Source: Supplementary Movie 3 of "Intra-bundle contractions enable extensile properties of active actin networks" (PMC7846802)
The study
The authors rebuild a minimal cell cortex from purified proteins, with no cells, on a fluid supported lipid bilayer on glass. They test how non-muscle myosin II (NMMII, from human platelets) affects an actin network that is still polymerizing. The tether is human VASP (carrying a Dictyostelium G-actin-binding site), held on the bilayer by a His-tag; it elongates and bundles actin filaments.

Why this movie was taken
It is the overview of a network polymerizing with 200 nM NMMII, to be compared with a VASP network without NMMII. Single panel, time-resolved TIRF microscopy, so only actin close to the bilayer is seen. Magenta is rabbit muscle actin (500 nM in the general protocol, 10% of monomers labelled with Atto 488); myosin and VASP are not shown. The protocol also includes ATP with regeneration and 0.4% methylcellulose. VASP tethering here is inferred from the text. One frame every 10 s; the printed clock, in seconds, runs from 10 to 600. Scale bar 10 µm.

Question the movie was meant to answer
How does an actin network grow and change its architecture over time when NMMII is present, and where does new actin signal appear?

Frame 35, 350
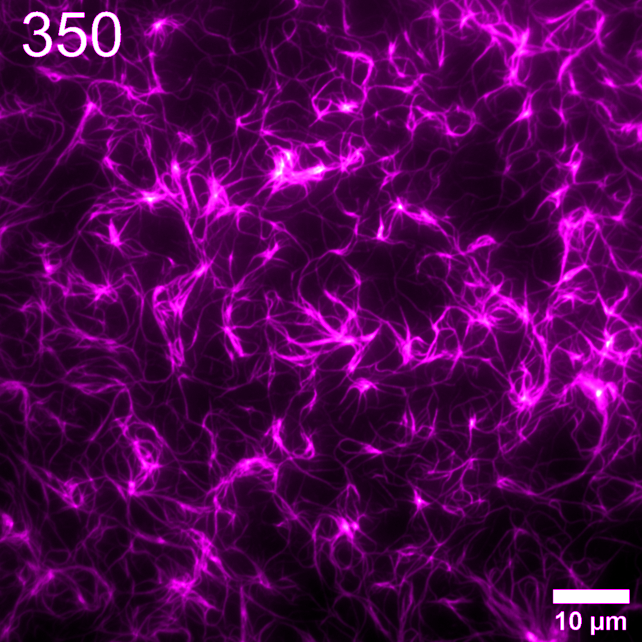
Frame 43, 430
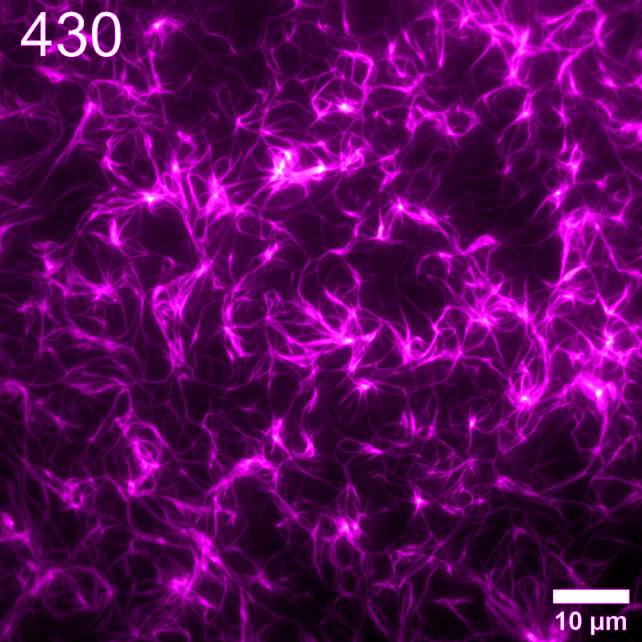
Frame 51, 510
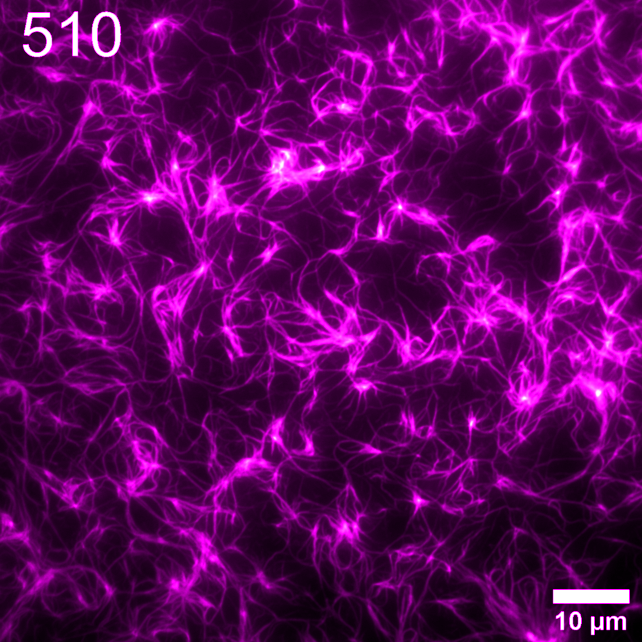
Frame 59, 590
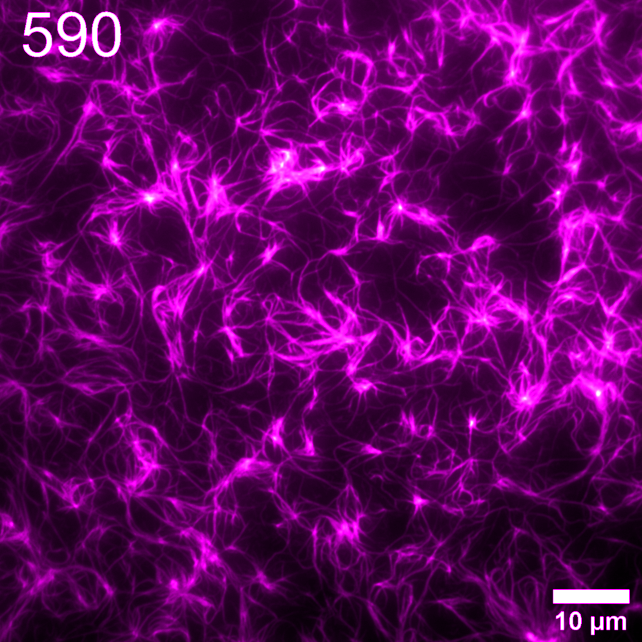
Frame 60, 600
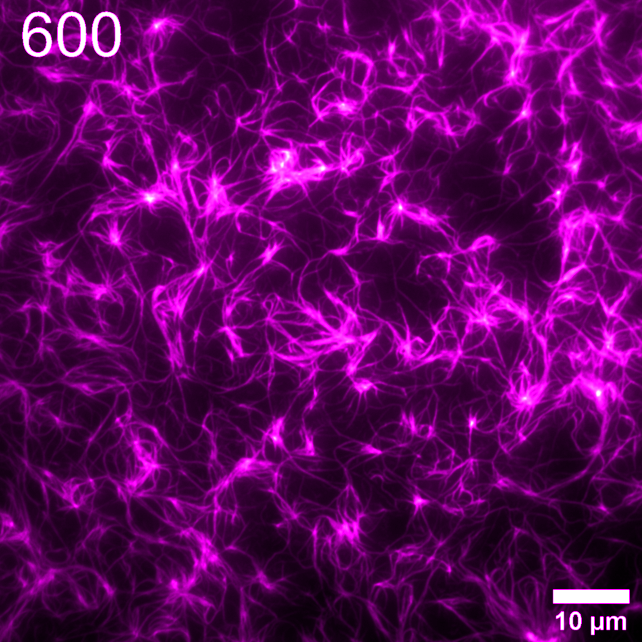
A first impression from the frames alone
A point-like actin focus lights up late, while the network as a whole stops gaining actin. Until about clock 380 the claw-shaped node is a diffuse, splayed bundle. From about 410-430 a point-like peak appears at its hub and persists to 600. The left tip of the upper-left fan also looks sharper late on. Over the same period total actin flattens and the central star's core spreads. A late, local peak does not fit simple monomer-limited growth, in which all dense sites should slow together. Inference: late myosin or VASP accumulation could compact filaments already present at a junction. Crossing bundles or a strand settling closer to the bilayer could also make a bright point.

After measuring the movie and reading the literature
"Late" bright actin spot had grown all along
A bright actin spot that seems to switch on late was already the brightest point of its junction from about 90 s and brightened along with total actin; it looks sudden mainly because the colour scale turns from magenta to white, although this one spot also sharpened and brightened more than most other junctions.

What cannot be tested comes first: there are no raw data, and neither myosin nor VASP is visible in this movie, so the cause of any sharpening here is unknown.

The claim was that a junction stays diffuse until about 380 s and then lights up as a point while the network stops gaining actin. Two nodes were offered; neither starts late. The colour table runs linearly from black to magenta to white, so intensity can be recovered almost unclipped. On that scale the claw has its maximum in the same place from frame 9, reaches 58% of its final peak by clock 200, and keeps a nearly constant ratio to total actin from frame 31 (4.5-5.0). The eye notices it when it whitens. Total actin flattens only after about frame 50. The second example, the left tip of the upper-left fan, saturates early and broadens; Fig. 4c appears to show it already bright at 200 s.

Several measurements go against calling the claw ordinary. It slows around frames 21-32 and then climbs again in small steps. Its late peak growth, x1.43, far exceeds the median node's x1.13 (rank 14 of 272). Its core narrows from a streak to a round spot, and its peak gains 14% relative to actin within 1 µm, the largest of 272 nodes present at frame 31, while most nodes broaden. No mid-movie node in the network without NMMII reaches that value (maximum 1.08 of 79). So there is a modest real effect beneath the display effect, in one node.

Limits on that effect: among nodes chosen at the end it ranks twelfth of 254, and it was picked by eye. Whole-field focus change is unlikely.

Is myosin responsible? Not shown. Sharpening nodes as a class are no rarer without NMMII (4 of 79 and 17 of 93, against 6 of 272 and 21 of 254), and the one hub with labelled NMMII broadens as it fills. Strands merging or overlapping is the simplest reading, by inference; a strand settling nearer the bilayer would look the same.

The paper reports inner-region monomer incorporation and barbed ends at cluster centres, so a hub that gains actin is expected. Compaction of membrane-bound actin into foci by myosin is known from PMC3545444, without polymerization. What remains unreported is a single mildly sharpening hub. No independent repeat exists: Movie 1 is a crop of this same field with a clock about 200 s later.

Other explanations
Shares below are for the residual sharpening of one node.
1. Late NMMII or VASP compacts the junction (about 0.15). For: peak rises relative to its 1 µm integral, rank 1 of 272, and above every one of 79 mid-movie control nodes. Against: node sharpening as a class occurs without NMMII, at no lower rate; the 1 of 1 labelled hub broadens (area above 70% of peak 49 to 124 px by frame 57; later frames clipped); the claw also gains actin until f45, so it is not pure compaction. VASP is never imaged.
2. Crossing or zippering of bundles (about 0.55). For: strands above the hub visibly rearrange at f38-44; VASP-only nodes sharpen too. Against: single filaments are not resolved.
3. A strand settles nearer the bilayer (about 0.2). For: would give steps such as +6.9%. Against: nothing tests it in one channel.
4. Local monomer incorporation at the hub, as the paper proposes (about 0.1). For: 1 µm integral +28% from f30 to f45. Against: predicts swelling, whereas the core narrows.
5. Whole-field refocus (<0.03). Against: smooth global sharpness decline and broadening of most nodes.
Selection by eye from about 250-270 nodes inflates all of these.

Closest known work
Nearest opened, same system: PMC7846802 (source). Same network and actin gain at hubs; differs in describing swelling, not a sharpening hub. Nearest opened, same mechanism: PMC3545444 (matching passages only). Synthetic myofilaments fragment and compact membrane-bound actin into foci; differs in using pre-formed phalloidin-labelled filaments, no polymerization and a different myosin. PMC6171965 and PMC9678364 (title/abstract only, not opened): simulated actin asters and clusters. Left as new: one mildly sharpening hub with no tested cause.

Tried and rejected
First node census was contaminated by the clock and scale-bar overlays (614 'nodes', medians exactly 1.00); repeated with masks. The first fan-tip coordinate was wrong, corrected in a check. The first Movie 1 match suggested about 180 s offset from sparse sampling; full sampling gives about 200 s (its last frame falls beyond the main movie). Positive control: an artificial late focus added at the claw moved the index from 1.12 to 1.18 and 1.24, so the index responds; a second synthetic site was not a local peak, its index fell (0.96 to 0.91), and it is uninformative. Movie 2 has another magnification, so rates compare only roughly. Movie 6 gave only 24-30 nodes, mostly moving. Reliance on r=0.992 was dropped because rising traces always correlate. Four searches covered titles and abstracts only.

